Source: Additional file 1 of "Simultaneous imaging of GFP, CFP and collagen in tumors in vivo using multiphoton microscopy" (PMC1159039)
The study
The authors develop a multiphoton method to separate two genetically encoded fluorescent proteins and collagen signal in living tumors, so that different cell populations can be compared in the same tissue.

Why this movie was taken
It compares two MTLn3 rat mammary carcinoma lines of differing metastatic potential, injected as a mixture into the mammary fat pad of a SCID mouse. After about 3 to 4.5 weeks the tumor was exposed through a skin incision and imaged under isoflurane anaesthesia. White: CFP, high metastatic cells. Green: GFP, low metastatic control cells. Purple: second harmonic signal from collagen fibers. Single merged panel, 880 nm excitation, 20× objective. The methods state that time-lapses were taken over 30 min; the interval for this file is not given, and no clock or scale bar is visible in the frames shown.

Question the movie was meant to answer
How do cells of the two populations behave over time in the same tumor environment, and how is that behavior related to the collagen fibers?

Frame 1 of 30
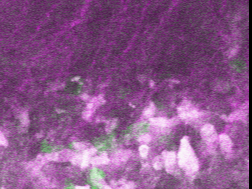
This is the edge of a living mammary tumor, where two carcinoma populations share one host environment: CFP-expressing high metastatic cells, GFP-expressing low metastatic cells, and fibrillar collagen, which gives second harmonic signal without any label because its triple helices pack in ordered arrays. Unlabelled host cells, such as macrophages, fibroblasts and endothelium, are probably present but invisible. In other work on MTLn3 tumors, carcinoma cells crawl by actin-driven protrusion and adhesion, often along collagen fibers that serve as tracks toward vessels. Mixing the lines gives both the same matrix and host signals, so differences in motility should reflect mainly the cells themselves.

At the start, CFP cells are packed into a dense cellular zone bordering a matrix region where faint collagen fibers run roughly parallel and obliquely toward the cells. GFP cells are fewer and dimmer here, scattered among the CFP cells, so the populations are intermixed in this field. Cell shapes vary: some CFP cells are rounded, while one bright cell tapers to a point inside a dim space, which may hold unlabelled cells or fluid. That taper suggests polarity, but one frame cannot show whether it is migrating or simply squeezed by neighbours. Few labelled cells lie among the fibers themselves.

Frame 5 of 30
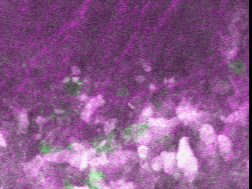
A few cells are leaving the tumor edge while most of the mass stays put. Above the dense zone, a small CFP-positive body moves steadily toward the collagen, covering about two of its own diameters. A second emerges near the top of a bright CFP cell and ends up about where the first began, suggesting that cells follow one another along a shared path. Near the dark, GFP-rimmed round structure, more small CFP bodies become visible, one of them on the matrix side.

Steady progress in one direction, against stationary neighbours, argues for active crawling over tissue drift. These bodies are much smaller than the packed CFP cells, so they may be slender cells seen partly in focus, or host leukocytes carrying tumor-derived fluorescence or autofluorescence. No fiber is clearly seen guiding them.

The tapered CFP cell keeps its shape and place, so its taper is probably packing, not migration. GFP cells show no clear displacement.

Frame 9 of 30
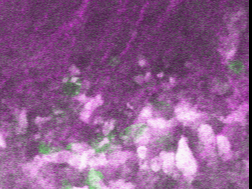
Motility at the matrix border is not limited to CFP-positive cells. A dim GFP-positive body travels about three of its own diameters from the tumor edge, outpacing the CFP bodies, and ends near the lower ends of two collagen fibers. Its smooth path past stationary neighbours argues for crawling, but whether it is a low metastatic carcinoma cell or an autofluorescent host leukocyte is unclear.

The following CFP body keeps advancing in the same general direction, while the leader moves less. Nearby, a joined CFP pair comes apart: one part stretches toward the matrix, then becomes compact and separate, as if it protruded and then pulled in its rear. Two touching cells parting seems likelier than division, given their small size.

The packed cells, including the tapered one, hold position, so motility remains confined to a small minority. Fibers may guide the GFP body, but it has not yet visibly followed one.

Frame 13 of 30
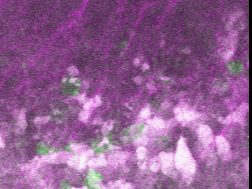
The GFP-positive body moves in a stop-and-go way. It holds near the ends of the fibers for most of this interval, and in the last step a compact GFP body lies almost two diameters farther into the matrix, beside one fiber and displaced roughly along it. If this is the same cell, it is the best sign yet of fiber-guided crawling, but a different cell entering focus could look alike.

The following CFP body advances until it sits against the leader, which shifts only sideways. Close contact fits a shared path, or a local block to the leader. Of the separated pair, one member can no longer be traced with confidence, while a flattened, elongated CFP body remains near the other's position, so that cell may have changed shape or partly left the focal plane. A dim CFP body farther along also moves into the matrix, and new dim ones appear behind, so the traffic continues. Packed tumor cells stay put.

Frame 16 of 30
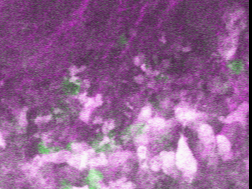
The migrating minority is forming a file, which strengthens the shared-path reading. The flattened CFP body rounds up and crawls about one and a half of its own diameters toward the leader-follower pair, so three CFP bodies now lie in a line. The front two barely advance, and the follower narrows against the leader, as a cell might when squeezing past an obstacle. The file is mixed: one dim GFP-positive body lies against the follower and another directly behind the third CFP body, so both kinds of cell probably use this route. A matrix gap or signals passed between cells could produce such a file; neither is visible here.

The first GFP body halts beside its fiber, so its one step along the fiber remains the only hint of guidance.

By the round GFP-rimmed structure, the matrix-side CFP body gains a sideways arm in the last step, perhaps a new protrusion or a second cell entering focus. The packed carcinoma cells keep their arrangement, although deeper in the cellular zone a CFP body becomes visible against a GFP cell, by movement or by entering focus.

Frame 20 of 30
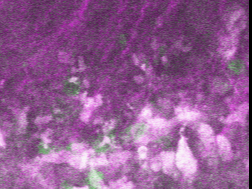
Bodies of both labels now advance. A small CFP-positive body, farther along the border than the file, moves into the matrix by about two and a half of its own diameters, quickly at first, and slows as it reaches the lower part of a collagen fiber; adhesion there is only a guess at why. The GFP-positive body behind the file fades from its place, and a similar one appears about three diameters farther into the matrix, with a small CFP body about one diameter behind. If it is the same GFP cell, it outpaces the CFP bodies, but the link is uncertain because its signal weakens on the way.

The tapered CFP cell changes too: a thin process appears at its tip, reaches into the dim space and swells into a small bulb. Protrusion or blebbing by a polarised cell fits best, though a separate cell entering beside the tip could look alike. Its main body and the other packed cells hold position.

The file stays blocked, its leader stretching with little net gain. The first GFP body pauses and dims, as stationary GFP cells do, so a small focal shift is likelier than a change in that cell. By the round GFP-rimmed structure, the sideways arm becomes a separate, elongated body, making my second-cell reading likelier than a protrusion.

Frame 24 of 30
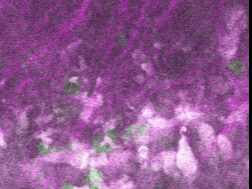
The second path past the file stays in use, and cells of both labels appear to share it. A small CFP-positive body crawls about two of its own diameters into the matrix, trailing the GFP body and passing where that body had been two frames earlier; both bend the same way before the GFP body is lost from view. Such close following fits a common gap or attraction between cells, and neither can be told apart here. The CFP body then stops abruptly, short of the fiber's visible end, so collagen contact need not be what stops it. The earlier CFP leader ahead fades, probably leaving focus.

At the tip of the tapered cell, the small CFP bulb brightens on a narrow neck, so it is a lasting structure and not a flicker.

Beside the round GFP-rimmed structure, the bright CFP cluster extends a short projection toward the matrix, and one step later a small elongated CFP body lies just beyond it. A cell squeezing out and releasing its rear fits this sequence, although a separate cell rising into focus could look similar. Farther into the matrix, a dim elongated signal appears roughly parallel to the fibers: an aligned cell or collagen entering focus.

The file remains stalled, and the GFP body beside the first fiber stays put, dimming along with stationary GFP cells.

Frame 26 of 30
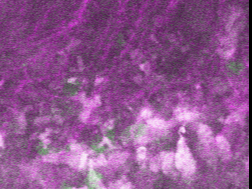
Movement at the border continues in short, separate episodes. On the matrix side of the CFP cluster capping the tapered cell, a barely visible streak becomes a slender CFP body, then a compact, brighter one with little forward travel. It may be a crawling cell retracting its rear or rounding up after squeezing through a gap, but a cell rising into focus would look similar. The bulb at the tapered cell's tip brightens further, and its neck stays narrow.

Deeper in the matrix, the small round CFP body that had trailed the GFP body along the second path first holds still, then a dimmer, elongated body appears about one diameter farther in. If this is the same cell, its abrupt stop was a pause, and it has stretched and moved on. Beside the round GFP-rimmed structure, the recently separated CFP body broadens sideways instead of advancing, as if exploring a new direction.

The dim fiber-parallel signal fades, so it gives little evidence of fiber-guided crawling. The packed carcinoma cells shift slightly together, which is tissue drift, and keep their arrangement. The GFP-positive cells show no independent migration.

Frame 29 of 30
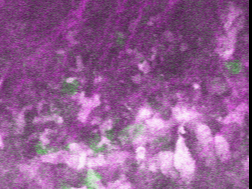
One CFP-positive body now makes the clearest advance, moving deep into the matrix. The dim, elongated body that I tentatively linked to a paused cell covers about two of its own diameters, shortening as it goes, with a quick step, a slower one, then another quick one. It ends within about one diameter of where the first CFP body on the second path had faded, which supports a shared route. Its path runs at roughly 30 degrees to the fibers' axis, so it is neither along nor straight across them; it probably uses gaps or soft tissue, with no close fiber contact visible. A second slender CFP body appears behind it late on, though it may have risen into focus.

The body beyond the cluster capping the tapered cell stays compact and stationary, so its earlier change was rounding or refocusing, not travel. The dim GFP body near a fiber also holds its place. Stationary GFP and CFP cells brighten together while the fibers change little, so this is probably a small focal or detection shift and not altered expression. The packed carcinoma cells keep their arrangement, so motility in this interval remains with a small, mostly CFP-positive minority of uncertain identity.

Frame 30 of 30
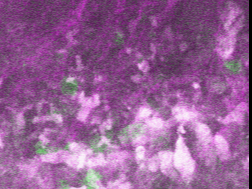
The deepest CFP-positive body is turning rather than gaining ground: it shifts sideways by less than one diameter and becomes elongated along the tumor-to-matrix direction, as a crawling cell might when it repolarises between steps. A tilt or slight focal change could look similar. The slender CFP body behind it stays visible and reaches slightly farther toward the matrix, which modestly favours a real cell on the same route, though neither visibly follows a fiber.

The compact body beyond the cluster capping the tapered cell, the bulb at that cell's tip, the GFP body near the fiber and the packed carcinoma cells all hold position.

Across the movie, then, motility is episodic and limited to small bodies at the border. Most are CFP-positive, but one GFP-positive body clearly advanced and a second probably did, both at least as fast as the CFP bodies, and the labels seem to share paths. More CFP movers are expected where CFP cells are more numerous, so the movie does not show that the high metastatic line is more motile, and the moving bodies may include host leukocytes. Guidance by collagen remains unproven.

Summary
Two carcinoma lines share this tumor edge, where a packed cellular zone meets collagen-bearing matrix. In MTLn3 tumors generally, actin-driven protrusion and adhesion move cells. Here, most packed cells stay put from frame 1 to 30, apart from slight common drift, while small bodies, mostly CFP-positive, move in short episodes.

By frame 5, CFP bodies advance into the matrix. By frame 9, a dim GFP body has covered about three of its own diameters to the fibers' lower ends; one further step (frame 13) may be the same cell. By frame 16, CFP bodies form a file with GFP bodies beside and behind it, then stall. Around frames 17–22, a second GFP body probably advances about three diameters, with a CFP body close behind it; that CFP body pauses, and is probably the one that goes deepest by frame 29. The tapered CFP cell keeps its main body in place, but a thin process appears at its tip and becomes a lasting bulb by frame 20. More small bodies lie in the matrix at frame 30 than at frame 1, suggesting net outward traffic, although a focal shift may have revealed some: GFP cells that do not move brighten, dim and brighten again. No clock is visible, so times are frame numbers only.

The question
This movie answers it partly. Most movers are CFP-positive (frames 5, 16, 20, 24, 29), but GFP bodies also move, one clearly (frames 5–9) and one probably (frames 17–22), and over those stretches they are at least as fast as the CFP bodies. Because GFP cells are fewer and dimmer here, a larger number of CFP movers does not show greater motility of the high metastatic line. Some movers may be host leukocytes, and this is one field. Most large labelled cells of both lines stay in place.

For collagen, the answer is weak. Bodies approach fibers (frames 9, 20), and one GFP displacement runs almost along the fiber axis (frame 13), but the deepest mover travels at roughly 30 degrees to it (frames 26–29). Sustained guidance is not shown. Another movie of this study, at higher magnification, is captioned as showing both lines crawling on collagen fibers.

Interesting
1. The tapered cell gains a thin process at its tip (frames 17–18), then a bulb on a narrow neck in the dim space (frames 19–30). It could be a protrusion or bleb from a polarised cell, or a separate cell. Its appearance is fairly certain, its origin is not. Intravenous dextran would show whether the space is a vessel, and z-stacks whether the two are connected.

2. The round GFP-rimmed structure has a CFP body at its margin throughout, while its centre, dark at first, fills in and nearly matches the rim late in the movie. The focal plane may have moved off a region that excludes GFP, such as a vacuole; free GFP usually enters the nucleus. An autofluorescent macrophage is also possible. The filling is clear, the identity is a guess. Spectral imaging, z-stacks and macrophage labelling would test it.

3. Small bodies follow one another and queue (frames 13–24), and the two labels mix: a CFP body passes where a GFP body was two frames earlier. In other work, MTLn3 cells and macrophages arrange themselves in alternating streams on thin matrix fibers, as reported for mammary tumors in vivo (PMC8234170). Here the bodies may share a matrix gap, follow signals between cells, or be leukocytes. Queueing is moderately certain, its cause unknown. Labelled leukocytes, three-dimensional tracking, and blocking EGF or CSF-1 receptors could separate these.

